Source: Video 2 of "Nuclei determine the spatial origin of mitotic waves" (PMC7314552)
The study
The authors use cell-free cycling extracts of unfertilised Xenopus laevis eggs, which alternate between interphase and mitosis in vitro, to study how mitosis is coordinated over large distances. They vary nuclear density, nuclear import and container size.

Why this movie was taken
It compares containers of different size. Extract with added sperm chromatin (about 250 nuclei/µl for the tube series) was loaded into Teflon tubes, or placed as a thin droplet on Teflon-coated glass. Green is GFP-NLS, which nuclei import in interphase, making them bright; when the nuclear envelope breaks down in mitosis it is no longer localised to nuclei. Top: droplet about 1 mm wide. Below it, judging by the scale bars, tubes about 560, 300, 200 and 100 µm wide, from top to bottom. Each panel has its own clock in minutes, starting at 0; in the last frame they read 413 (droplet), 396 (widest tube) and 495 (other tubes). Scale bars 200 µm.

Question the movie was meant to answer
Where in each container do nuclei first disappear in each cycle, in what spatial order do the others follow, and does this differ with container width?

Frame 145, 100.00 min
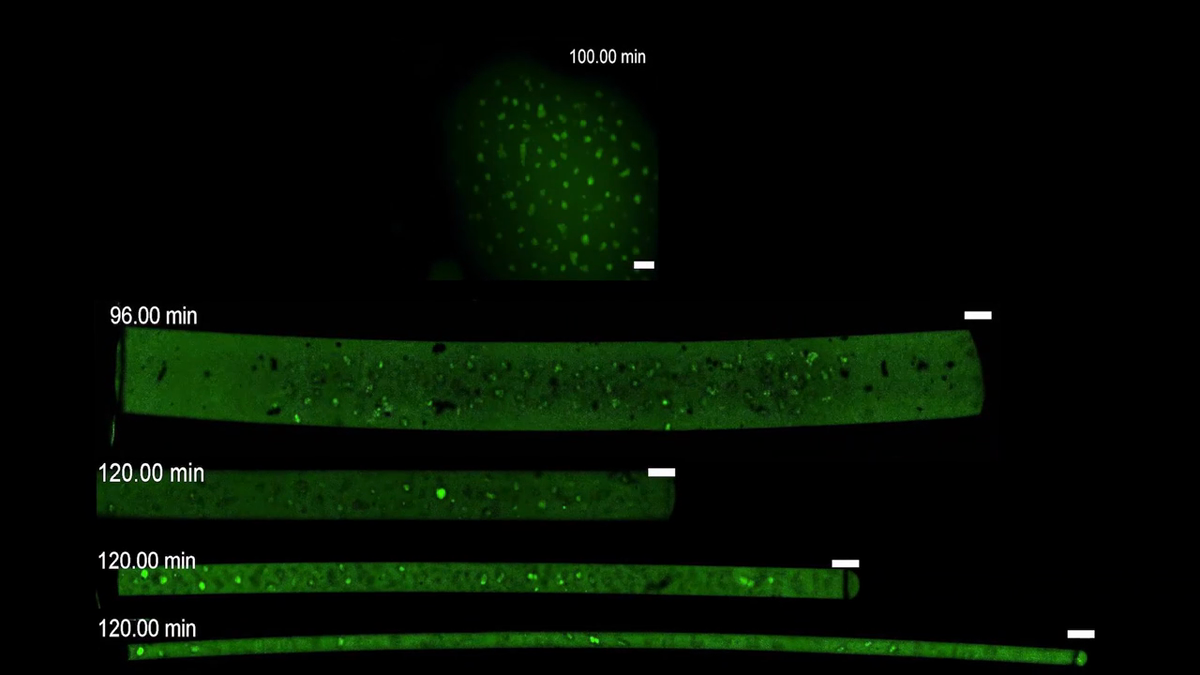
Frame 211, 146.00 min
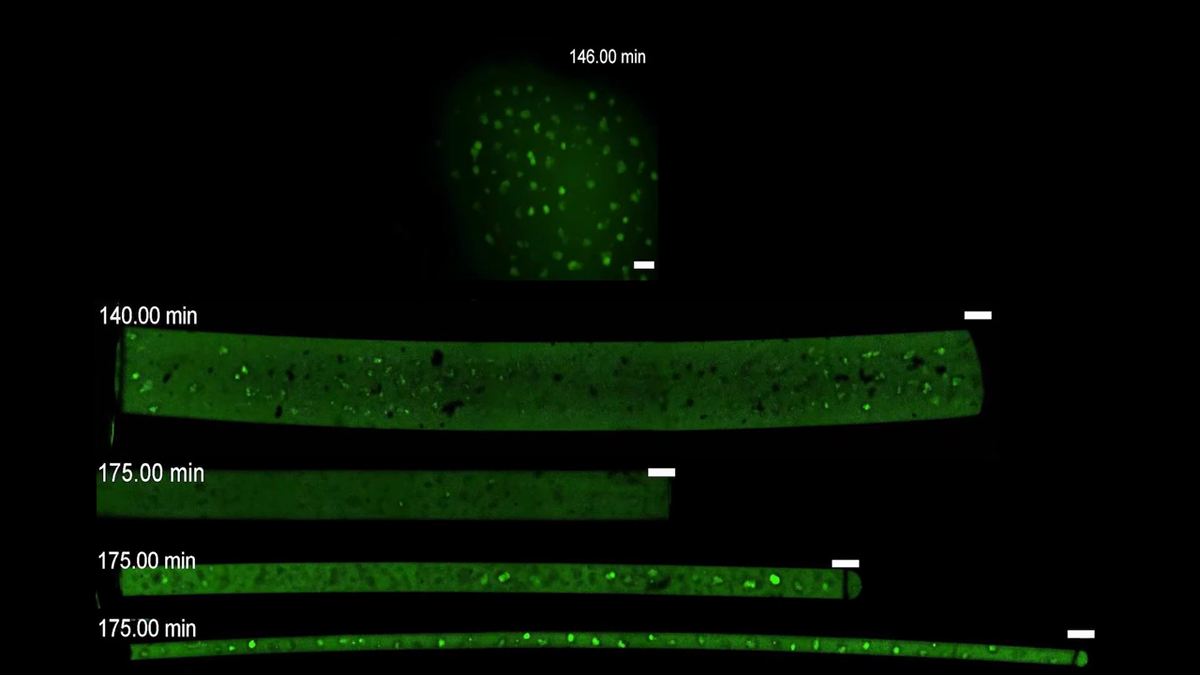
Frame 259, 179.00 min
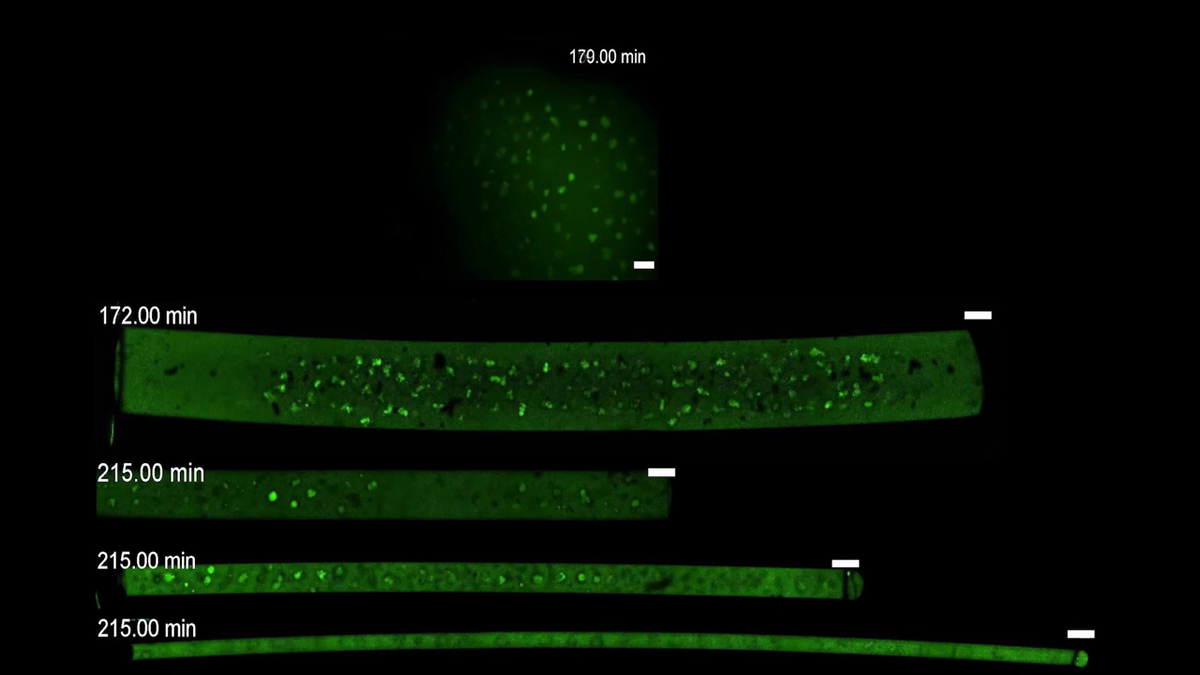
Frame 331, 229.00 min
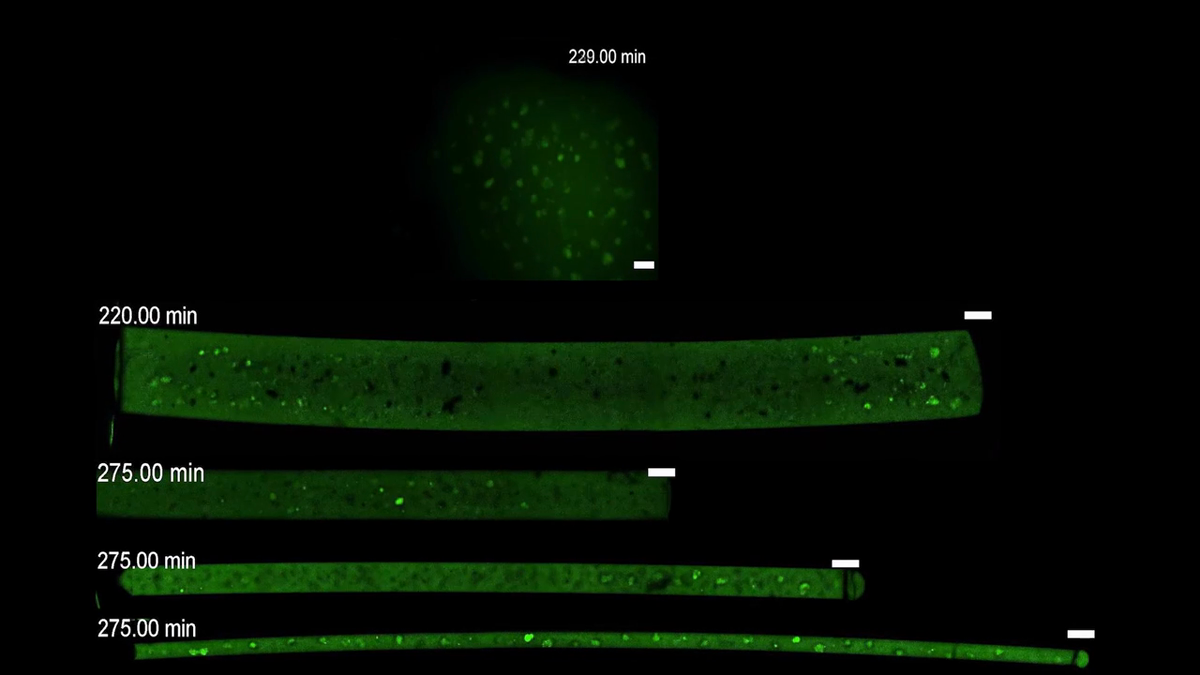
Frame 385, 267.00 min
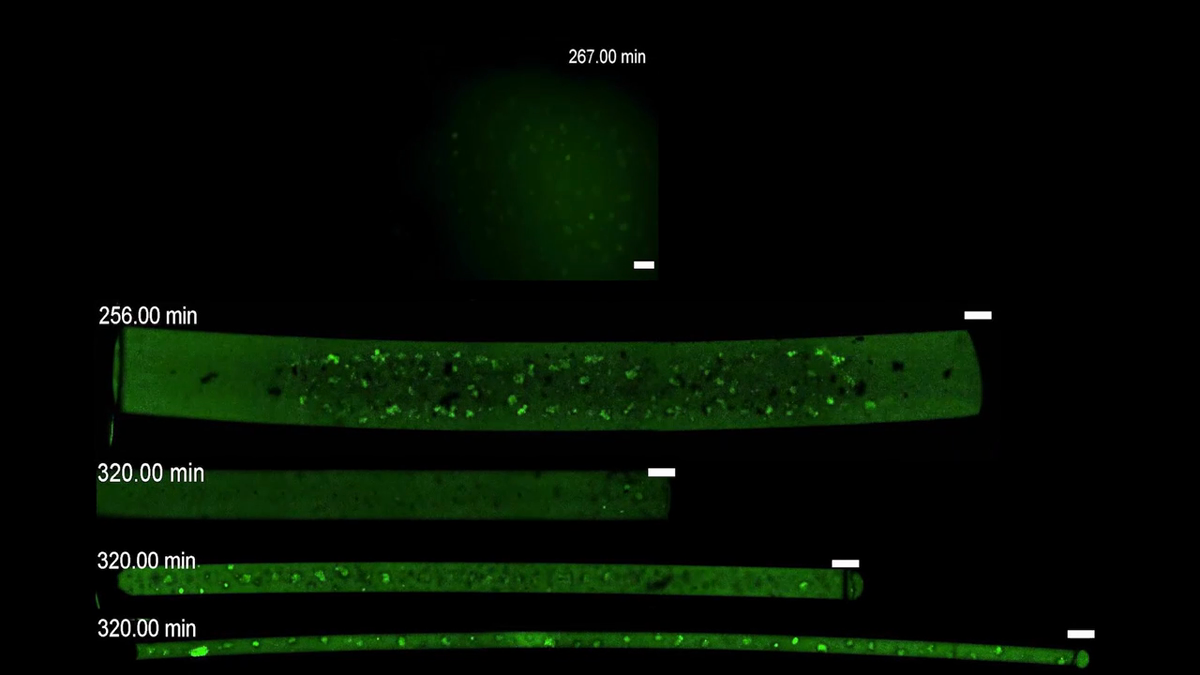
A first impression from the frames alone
Mitosis starts at both ends in the widest tube but at interior sites in the 300 and 100 µm tubes. Seen: in three successive cycles of the widest tube (from about 88, 152 and 230 min on its clock) nuclei at the two ends lose GFP-NLS first and fronts run inward. The 300 µm tube starts mid-tube for most of the movie, and the 100 µm tube starts from recurring interior sites. The 200 µm tube starts at one end only, so the trend is not strictly monotonic. Inference: two kinds of pacemaker may compete, one set by the boundary (gas exchange, surface, loading damage) and one set by nuclei that concentrate regulators. Which one wins could depend on how many nuclei share a cross-section.

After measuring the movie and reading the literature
Wide tubes start mitosis at their ends
In the one widest tube of frog-egg extract shown, mitosis began at the ends in 3 of 3 cycles and swept inward, while the narrowest tube started from interior spots; the source paper already reports, counts and models this.

What is not tested comes first: no movie here seals, opens or alters a tube end, and no other movie of the paper holds a wide tube. The movie shows one tube per width. The cause is therefore inferred, and the generalisation across tubes is the paper's, not mine.

Nuclei fill with GFP-NLS in interphase and lose it at mitosis, so the first place where bright nuclei vanish marks where mitosis starts. I built nuclear-texture kymographs and timed the losses in two ways. In the 560 µm tube the ends led in 3 of 3 cycles, by 16, 24 and 20 min against the interior median, and fronts ran inward at about 43-61 µm/min where the fit was good. The right end tied with the earliest interior object in the first cycle. A weaker interior origin interrupts the first two waves, and the middle of the third goes almost at once, after which no nuclei return.

In the 300 µm tube an interior site beat the visible right end in 5 of 5 cycles, but the left end is out of view and its side leads in the fifth. In the 100 µm tube interior sites beat both ends in 3 of 4 cycles, with one tie. The 200 µm tube led from its left end in 3 of 3, the last one noisily. The observation is confirmed.

The first reader proposed that boundary and nuclear pacemakers compete, decided by nuclei per cross-section. The competition is the source paper's own account of this video. Fig 5-S1 draws the same three tubes with both wave types, Fig 5 counts 66 tubes by width and density, and Fig 5-S2 adds three 560 µm tubes. The cross-section part is only partly supported: at low nuclear density the 560 µm tubes remain about 0.83 boundary-driven.

Why ends run fast is open. Regulator build-up at the edge of a nuclear array rests on a model and a GFP correlation. The end lead grew from the first to the second cycle but shrank in the third, which does not cleanly fit a steadily faster end. A physical end effect is possible: edge sources without a nearby nucleus are reported in wells (PMC7755385). Late ends in narrow tubes show that an end alone is not enough.

The finding is real, and it is the headline of the paper for this video. Nothing of it is new, so it scores low.

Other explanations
1. Physical or chemical end effect (air or oil contact, gas exchange, loading damage): about 30% as main or contributing cause. For: edge sources, including at sites with no nearby nucleus, occur in wells (PMC7755385). Against: the visible right end of the 300 µm tube trails an interior site in 5 of 5 cycles, and both ends of the 100 µm tube trail in 3 of 4 with one tie, so an end alone is not enough. An effect that scales with cross-section is not excluded. Untested.
2. Detection artefact (defocus, bleaching, stitching): about 3%. Against: fronts pass through nuclei that stay bright ahead of them, and two counting rules agree for 560 µm.
3. Chance choice of one tube per width: about 3% given the paper's 66 tubes; from this movie alone it could not be excluded.
4. The inner part of the third 560 µm cycle is extract run-down rather than mitosis: about 50%. It does not affect the early ends.

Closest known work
PMC7314552 (source, opened): same movie, same observation, same competition idea, plus counts and a model. PMC7755385 ('The nucleus serves as the pacemaker for the cell cycle', opened at passages): reports nuclear and edge sources in extract wells (195 nuclear, 182 edge and 367 other in one data set) and cites earlier edge starts; it does not vary container width in the passages read. PMC11237086 (trigger wave speed in extracts): search result only, not opened. Nothing of the main finding is left as new.

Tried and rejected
First 300 and 200 µm kymographs were contaminated by clock text, so those rows were dropped. Bin means mixed in false detections in narrow tubes, so a strict per-object count was added. Tubulin-movie filtering was inconclusive; other-movie intensity kymographs were dominated by illumination and text. Droplet edge-distance was limited by cropping. A step in 560 µm background at the terminal event was only 47 to 51 grey levels mid-tube.

